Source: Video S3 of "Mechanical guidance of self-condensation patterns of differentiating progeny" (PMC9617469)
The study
The authors make polyacrylamide hydrogels with patterned stiffness, coat them thinly with Matrigel, plate dissociated cells on them and film how the cells arrange themselves.

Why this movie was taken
It is the full liver bud mixture, following films of human mesenchymal stem cells (MSC) alone and MSC with endothelial cells (HUVEC). Here human iPSC-derived hepatic endoderm, HUVEC and MSC are mixed 2:4:5, about 2 million cells in total. The gel has a stiff central disc (about 111 kPa, about 4 mm across) surrounded by a soft region (about 4.5 kPa); the boundary is not drawn in the frames. Single-panel time-lapse fluorescence, red and green; the text does not say which cell type each colour marks. The printed clock runs from 0 h to 30 h in the usable frames. Frame interval not stated; no scale bar visible in the frames shown.

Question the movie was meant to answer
How does the distribution of the mixed cells change over time, and does it differ between the centre and the surrounding region?

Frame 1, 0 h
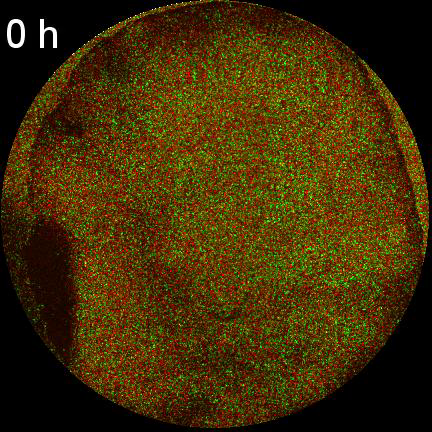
The three cell types of an early liver bud, hepatic endoderm, endothelial cells (HUVEC) and mesenchymal stem cells, have just been mixed as single cells on a gel with a stiff central disc and a soft surround. In other work, this mixture condenses into a three-dimensional bud because the mesenchymal cells grip the matrix through integrins, contract with actomyosin and drag their neighbours along, while cadherin contacts hold the gathering mass together. Matrigel coats both regions, so the cells should find similar ligand everywhere but different resistance when they pull: a stiff gel supports large focal adhesions and high traction, a soft one yields. The experiment asks whether that difference biases where the cells gather.

At 0 h the cells show no such organisation. The two labelled populations lie finely interspersed as a nearly continuous carpet, with no clusters, cords or sorting by type, and the centre is not consistently denser than its surroundings. The sparse areas near the margin, including one almost empty patch, probably reflect uneven seeding or the gel's edge, since cells have had little time to migrate. Which cell type carries which label is unknown, so I can follow collective movement but cannot assign it to a lineage.

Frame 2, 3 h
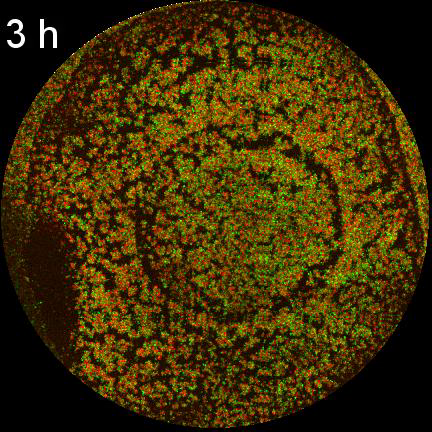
The cells have pulled together into small clumps within three hours, too fast for division to explain, so local contraction and new cell–cell adhesions are probably responsible. Across the surround the carpet has broken into mixed clusters separated by bare gaps. Both labels remain interspersed in the clusters, so the labelled populations are gathering together rather than sorting.

The centre behaves differently: its cells keep a finer, more continuous layer, bordered by an incomplete ring of cell-free gel. No such opening existed at 0 h, but the carpet was already a few per cent fainter along this circle, so the layer seems to have parted where it was slightly thin from the start. The ring probably marks the stiffness boundary. Cells on stiff gel may hold their positions through stronger adhesions, while those on soft gel yield to their neighbours' pull; a small step in the gel surface, which would thin the seeding there, or loss of poorly attached cells could also contribute. There is no net gathering toward the centre yet; the marginal bare patch persists, supporting a seeding or gel-edge origin.

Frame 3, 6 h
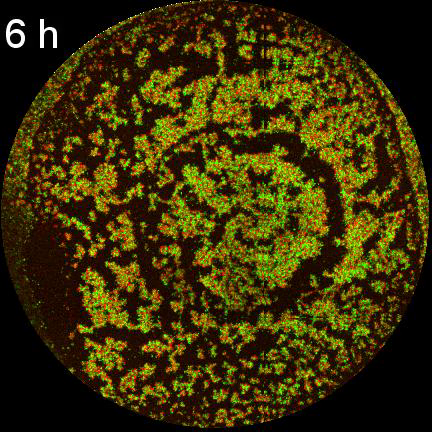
The mixed cells are still condensing, and small clumps have merged into larger, denser islands joined in places by narrow strands. Bare gel has expanded between them, as expected if cells contract on their neighbours and adhesions hold each merger, with cells probably also piling up. Both labels remain intermingled in every island, so there is still no sign of sorting.

The centre has now joined in: its layer has opened internal holes and drawn its rim inward, most clearly opposite the bare patch, leaving a lobed but largely connected mass. This weakens my earlier idea that cells on stiff gel simply hold their positions; they seem instead to contract later and more coherently.

The cell-free ring has widened and, along parts of it, both edges have retreated. Centre and surround are therefore pulling apart, each probably contracting toward its own mass, with few cell bridges to carry tension across. Nothing yet shows surround cells moving into the centre.

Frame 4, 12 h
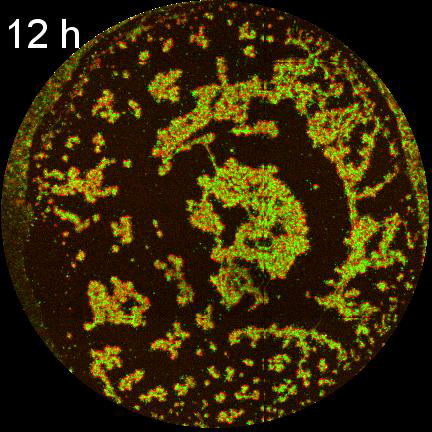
The central population is compacting into one coherent mass, while the surround condenses into many separate ones. The central mass has narrowed by about a third and covers over a third less gel. The side facing the bare patch has drawn in about twice as far as the opposite side, probably because it was the more loosely joined. Its small holes have partly closed, but a larger one has opened on that same side, and a thinner lobe hangs on by narrow connections. Cell–cell cohesion and contraction are therefore probably overcoming grip even on the stiff gel, with weakly joined places tearing.

The surround islands shrink and smooth nearly in place, so each seems to pull mainly on itself. Cells lining the gap have drawn into long cords curving around the centre, probably under tension between larger islands and perhaps pinned near the stiffness boundary.

The gap now widens mostly because the centre withdraws. One thin, straight cell strand still crosses it and may carry tension, but the surround as a whole is not moving inward. Both labels stay mixed inside the masses; one is beginning to be slightly over-represented at the rims, too weakly to call sorting.

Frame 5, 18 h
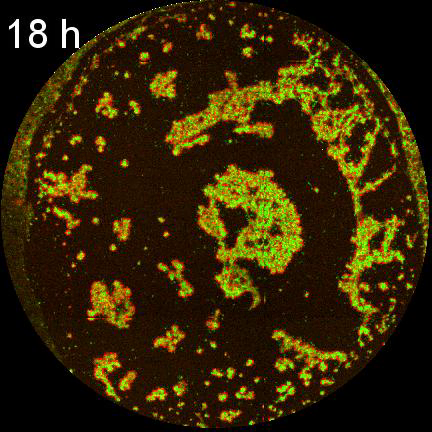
The centre and surround have lost their visible mechanical link and are each condensing onto their own mass. The thin strand that crossed the gap at 12 h is gone; it probably broke or detached under tension. The central mass has narrowed by about another seventh and covers nearly a fifth less gel, half the proportional loss of the previous six hours. Its smallest holes have shrunk, but the large opening and the narrowly attached lobe persist. Compaction is therefore continuing at a slower pace, perhaps because grip on the gel and the mass's own resistance increasingly oppose contraction.

The surround now contributes clearly to the widening gap. The cord below the centre has lost its free end and shortened by over a third, while neighbouring cords have drawn outward. This weakens my idea that the cords are pinned at the stiffness boundary; they probably recoil toward larger, better-anchored masses farther out. Smaller islands mostly tighten in place.

One label now reaches slightly beyond the other around essentially every sizeable mass, on all its sides, while the interiors remain mixed. Because the two coincided at the edges at 6 h and the bias is not one-sided, a lateral offset between channels does not explain it. One population may be spreading to the outside or along the gel, though optics at thickening edges could still mimic this.

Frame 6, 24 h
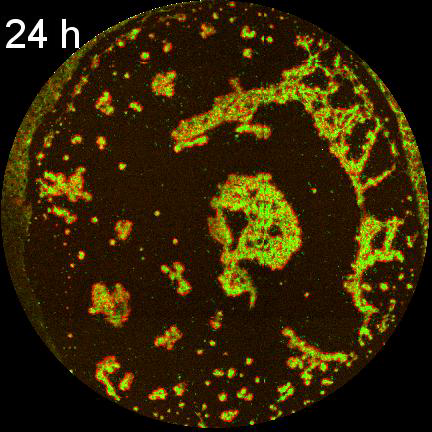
The central population is still compacting, but unevenly: the thin arm beside the large opening and the upper edge have drawn in toward the thick body, whose opposite side has barely moved. The mass is about a tenth narrower, the opening has narrowed, and the attached lobe has followed slightly. Thin, weakly anchored parts are probably yielding to contraction of the bulkier tissue. Some small internal holes persist or look clearer, so cohesion is not simply sealing the sheet.

In the surround, islands mostly tighten and smooth in place. Free ends of the cords above and below the centre retreat a little farther, and one strand linking two networks has thinned almost to a break, suggesting sustained tension. No surround masses are visibly joining the centre.

The label bias at the rims has grown around the central mass and the islands alike, so whatever produces it acts on both regions. Progressive sorting, with one population enveloping or spreading beneath the others, would fit; so would masses growing thicker, if the two channels are focused at different depths. The interiors remain mixed.

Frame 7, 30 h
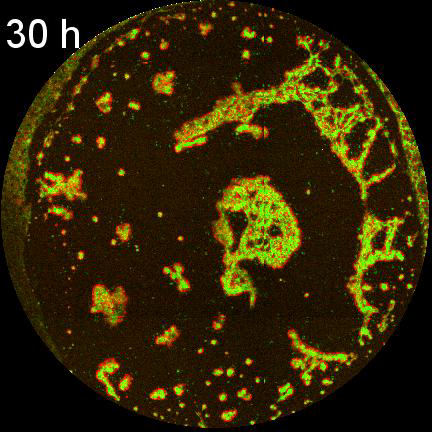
The central population is still drawing its thin side toward its thick body, but more slowly. The arm beside the large opening and the upper edge move in slightly while the opposite side stays put, narrowing the mass by only about a twentieth. The opening and small internal holes persist, so contraction is probably nearing balance with gel grip and tissue resistance, without having sealed the sheet.

Surround islands round up slightly in place, and the cord tips retract a little. The strand between the two networks is now at or near breaking, consistent with continued tension. A few tiny clumps in the gap have shifted toward the centre, but others stayed and at least one moved away, and none joins it, so this looks more like local wandering than recruitment.

The rim bias of one label has strengthened again, on every side of the masses, while the interiors still hold both labels. The steady growth since 12 h fits gradual sorting, but progressive thickening of the masses would also grow with time, so edge optics remain possible. By 30 h, the centre holds one connected mass and the surround many.

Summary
The mixed liver-bud cells organise by condensation: they probably pull on one another by actomyosin contraction, hold the gains through cell–cell adhesion, and are resisted by their grip on the gel, a balance of cohesion against substrate adhesion also proposed for other liver organoids [PMC5340403]. At 0 h they form a nearly continuous, intermingled carpet. By 3 h the surround has broken into clumps, while the centre stays a finer layer behind an incomplete cell-free ring. By 6 h clumps have merged into islands, and the central layer is contracting too, as a largely connected sheet. Between 6 and 12 h it narrows by about a third, while surround cells form separate islands and curved cords. The last visible strand across the gap is lost by 18 h, after which each population condenses separately. Change then slows steadily: the central mass's area falls by over a third from 6 to 12 h, then by nearly a fifth, an eighth and a tenth in successive six-hour steps. Its thin side draws toward its thick body, while the surround's islands round up and cord tips retract. The central mass ends lobed and perforated, so a closed, compact bud is not seen.

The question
The distribution changes from an even carpet to one large central mass surrounded by a wide bare gap and many separate islands, cords and networks. The difference between regions appears at 3 h, is clear at 6 and 12 h, and persists to 30 h. The movie therefore answers the descriptive question clearly, but the cause only partly. The match to a stiff disc is inferred, because the boundary is not drawn and no uniform-stiffness gel is shown. The companion films behave differently: MSC alone, and MSC with HUVEC, gather into a large continuous sheet with dense tissue piled around a thinner centre, whereas the full mixture tears apart around the centre. The outcome thus differs with the cell mixture, though each is a single film and seeding may differ. The central mass arises mainly from contraction of cells already there; small clumps in the gap wander both ways, and no substantial recruitment is visible. Individual cells and lineages cannot be followed.

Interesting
First, the layer parts in a ring by 3 h, before the centre visibly contracts, along a circle where the carpet was already a few per cent fainter at 0 h. A surface step at the boundary may have thinned the seeding, or a stiffness step may concentrate tension there. I am moderately confident in the timing, less in the cause; surface profiling, traction microscopy, a uniform gel and blebbistatin would separate these.

Second, one label reaches beyond the other around the masses: the two coincide at 6 h, differ faintly at 12 h, and differ on all sides of essentially every sizeable mass from 18 h, increasingly to 30 h, while interiors stay mixed. This could be sorting by differential adhesion or contractility, with one cell type enveloping or undercutting the others. I am confident the rim bias is there and is not a lateral channel offset, but not that it is sorting, since thickening masses imaged at different focal depths could mimic it; confocal sections with lineage markers and swapped labels would decide.

Third, one side of the surround keeps connected networks while the opposite side breaks into isolated islands. Local seeding density may contribute, because the networked side began relatively bright; but one sector that began equally bright also ended as islands, so density alone does not explain it, and gel or coating unevenness may matter. Graded seeding densities, with stiffness and ligand mapped, would test this.

